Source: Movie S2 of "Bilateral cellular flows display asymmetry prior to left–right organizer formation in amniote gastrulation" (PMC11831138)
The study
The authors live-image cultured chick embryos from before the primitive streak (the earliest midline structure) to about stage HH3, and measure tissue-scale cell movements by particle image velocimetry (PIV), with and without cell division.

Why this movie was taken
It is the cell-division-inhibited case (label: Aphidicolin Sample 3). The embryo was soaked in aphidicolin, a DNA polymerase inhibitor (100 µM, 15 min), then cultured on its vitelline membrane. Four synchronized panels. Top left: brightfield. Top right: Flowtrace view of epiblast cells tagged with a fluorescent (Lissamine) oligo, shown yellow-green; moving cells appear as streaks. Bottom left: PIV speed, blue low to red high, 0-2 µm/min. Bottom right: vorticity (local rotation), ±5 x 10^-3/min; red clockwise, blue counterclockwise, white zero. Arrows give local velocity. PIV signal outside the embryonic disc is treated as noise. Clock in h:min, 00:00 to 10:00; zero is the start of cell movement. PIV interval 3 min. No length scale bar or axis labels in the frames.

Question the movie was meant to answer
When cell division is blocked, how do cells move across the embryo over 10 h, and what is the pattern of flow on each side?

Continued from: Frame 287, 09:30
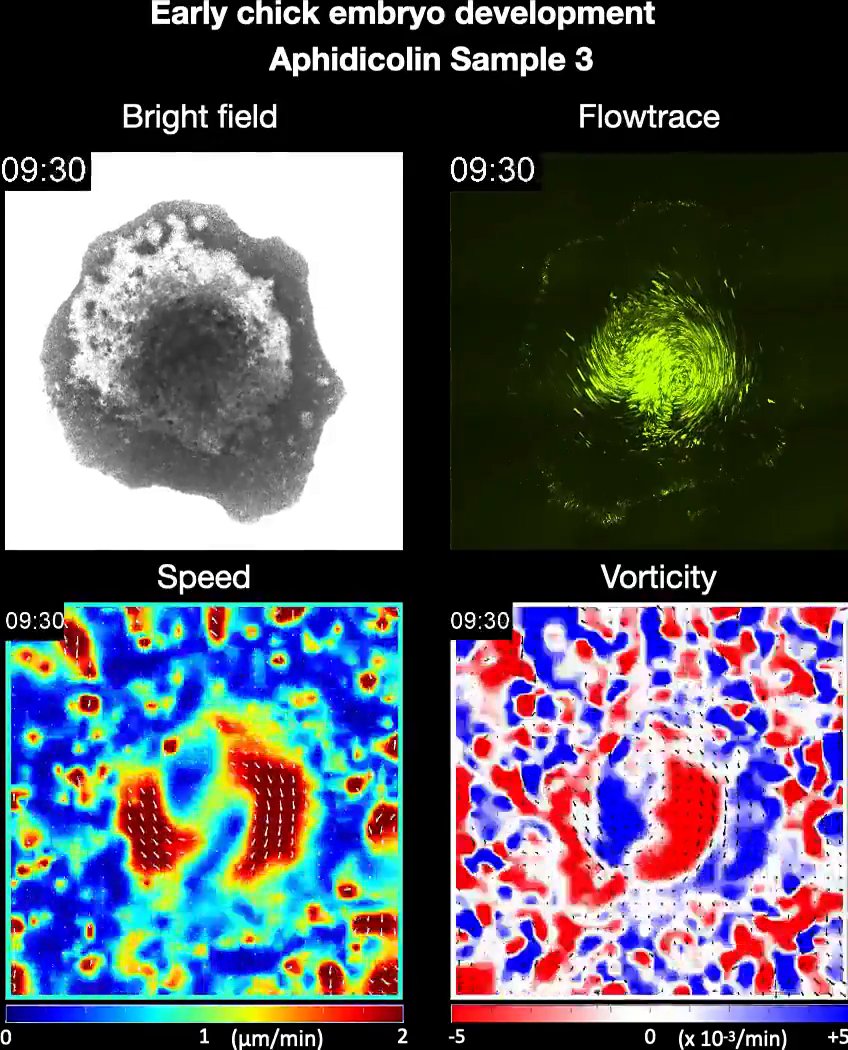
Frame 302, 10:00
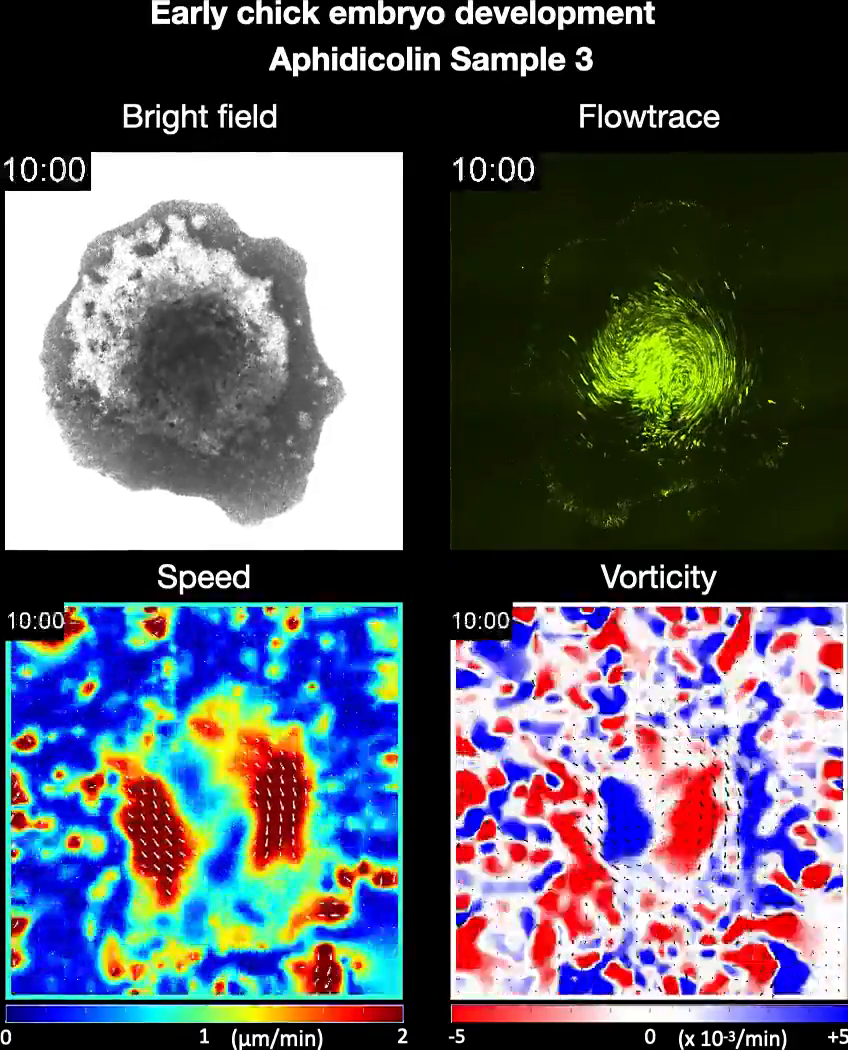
The epiblast ends the recording still circulating as two opposite vortices, with little net change over this last half hour. Marginal tissue on both flanks stays at or above the 2 µm/min ceiling and heads posteriorly, on the once-lagging side also medially. The forward midline flow stays near 1 µm/min or below. Brief lengthening of the fast bands, and the paler clockwise region at the end, fall within fluctuations, so they are not evidence of a new phase.

The slow midline, now persistent, strengthens the case that converging cells pile up rather than being carried forward, though loss from the epithelial plane is not excluded. The central darkening remains a rounded mass with no narrow streak.

Over ten hours, then, one flank started first, the other joined, and unequal paired flow persisted. If aphidicolin blocked division, contraction and existing cells probably sufficed to drive it. Division may instead support the rearrangements that turn convergence into elongation, but drug side effects or delay remain possible in this one embryo.

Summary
The early chick epiblast is a mechanically linked sheet. In other work, myosin contraction and intercalation near its posterior margin pull cells into two opposite vortices that share a forward midline stream [PMC10699781, PMC7511600]. This aphidicolin-treated embryo began nearly at rest (00:00). One flank moved first and reached about 1.5 µm/min by 01:48, when the other flank showed weaker, opposite rotation and cells between them already crept forward. Marginal tissue was then recruited on both sides, and the forward midline stream grew from about 1.1 µm/min at 03:06 to 2 by 05:42, closing both loops. Both margins were at or above the 2 µm/min ceiling from about 07:00, but the midline slowed from then, to about 1.2-1.3 by 08:15 and about 1 at the end. Meanwhile the central epiblast darkened into a broad, rounded mass, probably where converging cells thickened or accumulated, and no narrow streak appeared. Existing cells can therefore probably drive circulation without division, while streak elongation may need the cell supply or rearrangements that division provides. In an earlier study, the same aphidicolin soak left little or no mitotic activity, kept the phospho-myosin ring and cut streak length from 1.3 to 0.1 mm [PMC11087055].

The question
The cells flow as two counter-rotating vortices, clockwise on one flank and counterclockwise on the other. Marginal cells move toward the presumed posterior end, and midline cells return forward. The flow is bilateral but unequal: one side leads at 01:48, both loops are clear at 05:42, the halves come closest to matching near 07:30, yet clockwise rotation stays roughly a quarter or more larger throughout, and paired rotation persists at 10:00 with a weak midline. The movie answers the flow pattern clearly. It answers the role of division only partly, because mitoses are not visible, speeds saturate and this is one embryo. The paper's companion untreated embryo shows the same pattern and orientation, but with a narrow dark streak at the midline by 10:00. The posterior end here is inferred from flow, not from a streak.

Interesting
1. Margins and midline decouple. After about 06:45-07:00 the midline stream weakens while the margins stay fast, so inflow may be absorbed by thickening or cell exit. In the untreated embryo the midline is still near 2 µm/min at 08:30 and slows only later, as its streak appears. Earlier work found that aphidicolin shortens the polonaise flow (2.2 against 6.5 h) and proposed that the streak maintains it [PMC11087055]; early midline slowing could be part of that, although here rotation itself lasts. The slowing is fairly certain, its cause is not. Membrane-labelled light-sheet imaging could measure thickness, ingression and neighbour exchange.

2. The area opaca fails to expand. The blastoderm's outline shrinks by about 6% in area by 06:00, recovers only slightly, and turns from round (00:00) to lobed (08:15, 10:00). Edge cells normally crawl outward on the vitelline membrane [PMC12137940], and the untreated embryo's visible edge does advance after about 05:00. Edge cells may have lost attachment locally, been pulled inward, or lacked new cells. The change is clear, the cause is a guess. Edge tracking in more embryos, with attachment and actin staining, would help.

3. One flank starts first and stays stronger. Clockwise rotation is about twice the counterclockwise at 02:00-03:00 and 1.2-1.5 times it after 04:00. In the untreated embryo both flanks move from the start, and the same side becomes dominant only late, by about 1.3 times near 09:00. A review reports that right-side dominance arises about 6 h after onset and can persist under mitotic arrest [PMC12975908]; the panels do not label left and right, so this flank is only possibly the right. The early lead could instead reflect uneven contractility, tilted mounting or uneven drug exposure. Confidence is high for the inequality and low for its origin. Repeats scored by side, phospho-myosin staining and laser cuts could test it.

